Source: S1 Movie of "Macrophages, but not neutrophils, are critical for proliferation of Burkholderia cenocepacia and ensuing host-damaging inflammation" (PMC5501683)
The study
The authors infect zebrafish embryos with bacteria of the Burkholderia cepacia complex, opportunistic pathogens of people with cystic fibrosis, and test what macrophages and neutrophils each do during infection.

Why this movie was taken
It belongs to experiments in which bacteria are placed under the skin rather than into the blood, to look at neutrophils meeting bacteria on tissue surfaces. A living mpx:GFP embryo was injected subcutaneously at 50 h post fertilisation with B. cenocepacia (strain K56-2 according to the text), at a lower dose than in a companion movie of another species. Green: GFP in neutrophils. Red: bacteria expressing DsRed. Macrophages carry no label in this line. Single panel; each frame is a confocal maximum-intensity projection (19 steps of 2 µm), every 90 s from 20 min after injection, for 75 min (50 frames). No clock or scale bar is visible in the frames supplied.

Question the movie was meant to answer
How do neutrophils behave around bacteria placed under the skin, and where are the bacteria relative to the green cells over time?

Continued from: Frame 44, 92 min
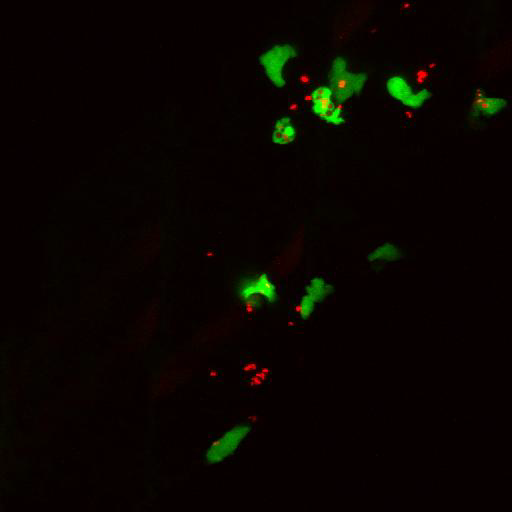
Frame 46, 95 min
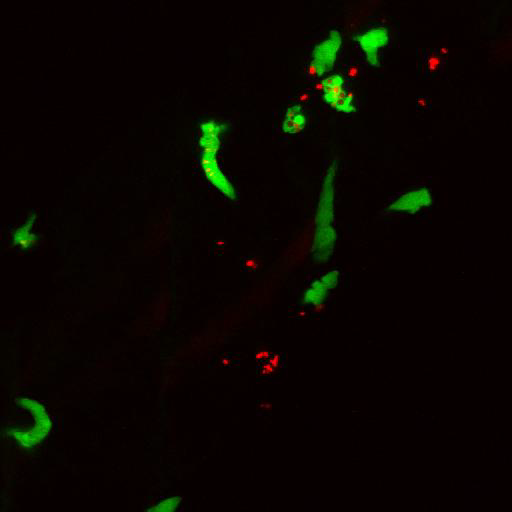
Neutrophils late in the movie behave much as they did early on, sampling *B. cenocepacia* quickly while a few hold on to what they have engulfed. The second visitor to the central cell slid past it within 90 s, re-exposing its covered spot exactly in place relative to the drifting clumps, and is probably the long, bacteria-free cell now crawling away below.

The loaded neutrophil near the lower patch sped up the tissue with its own spots; their row-like repetition probably reflects movement during the z-stack. The group of bacteria it had curved around was first displaced the same way, then stayed behind, suggesting it was dragged and lost, though an unlabelled macrophage could have moved it. The isolated spot it brushed past remains.

The central cell and round body stay put and vacuolated. Dim DsRed fills some of the GFP-poor spaces, perhaps from out-of-focus or degraded bacteria, so killing is unproven. The right-hand and lower clumps remain bare: more than an hour of neutrophil contact has left many bacteria uncleared.

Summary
Neutrophils crawl by actin-driven protrusion toward wounds and microbial products, and engulf bacteria they can grip. By 20 min they had gathered at the subcutaneous site. Around 30 min some apparently swept up scattered *B. cenocepacia* and carried it off; DsRed lying outside GFP fell by about a quarter by then, but showed little further net fall after about 40 min. From 33 min, many contacts ended with bacteria left behind. Several neutrophils briefly met at the right-hand clump at 43 min and had dispersed by 45 min, so no sustained swarm formed. Neutrophils moved this clump without taking most of it, and its area was almost unchanged after repeated contacts (40–92 min). Between 45 and 50 min one heavily loaded neutrophil, its bacteria in GFP-poor gaps like phagosomes since about 40 min, constricted into two bacteria-containing parts joined by a thin tail. It then stayed nearly immobile while lightly loaded cells kept travelling; by 87 min the tail was gone. At 95 min loaded cells coexisted with bare clumps. Killing was not shown, because cells that disappeared with their bacteria had probably left the imaged depth or the field. (Times follow the frame labels; the stated 90 s interval would put late events several minutes earlier.)

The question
The movie answers this partly. Neutrophils patrol quickly, contact bacteria repeatedly and carry some away, but leave many behind. Bacteria occupy three positions: within moving GFP cells (the left-hand and upper-left loaded cells, 45–68 min), briefly beneath or against neutrophils (right-hand clump, 43–82 min), and apart from any GFP cell (lower clump, bare in the 40, 53, 63 and 95 min frames). Transport and GFP-poor gaps (from about 40 min) make internalisation likely for some. Projection overlap alone proves little: bacteria covered at the upper edge were bare by 63 min. Unlabelled macrophages may hold some "free" bacteria, and bacterial survival cannot be judged. In the companion *B. stabilis* movie, taken at a higher dose, neutrophils pack into a large, lasting mass; the sparse patrolling here may reflect dose, species or both.

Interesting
1. The lower clump keeps a roughly cell-sized, rounded grouping whose spots rearrange (40–95 min) without losing area. Neutrophils mostly ignore it; one touched it just before 78 min and another covered part of it in the last frames, and both left it behind. Other bacteria travel with no GFP around them (37 and 88–90 min). Unlabelled macrophages may contain and shield such bacteria; a matrix-bound aggregate is the alternative for the clump. Confidence is low to moderate. Imaging mpeg1-labelled macrophages alongside mpx:GFP, or depleting macrophages, would test this.

2. The central loaded neutrophil splits, and both parts become immobile and vacuolated (45–95 min). The two parts together matched the earlier cell's area, which favours one cell pinching off a fragment over two attached cells. Spacious phagosomes or bacterial damage could explain the vacuoles. The companion movie's legend reports rupture of neutrophils that took up *B. stabilis*; neither part ruptures here. I am fairly confident of the change, not its cause. Membrane and acidification reporters, a death dye and killed bacteria would help separate these.

3. Neutrophils pull the right-hand clump without engulfing it: they shifted it by about half a cell length at 43–45 min and again at 78–82 min, and stretched it at 53 min before it regathered by 55 min. This suggests that cohesion or tethering resists uptake. Confidence in the displacements is high, but in elastic recoil only moderate to low, since the clear stretch occurred once and movement during the z-stack could lengthen it. Faster three-dimensional imaging with labelled matrix and macrophages, or adhesion-deficient bacteria, could identify the tether.

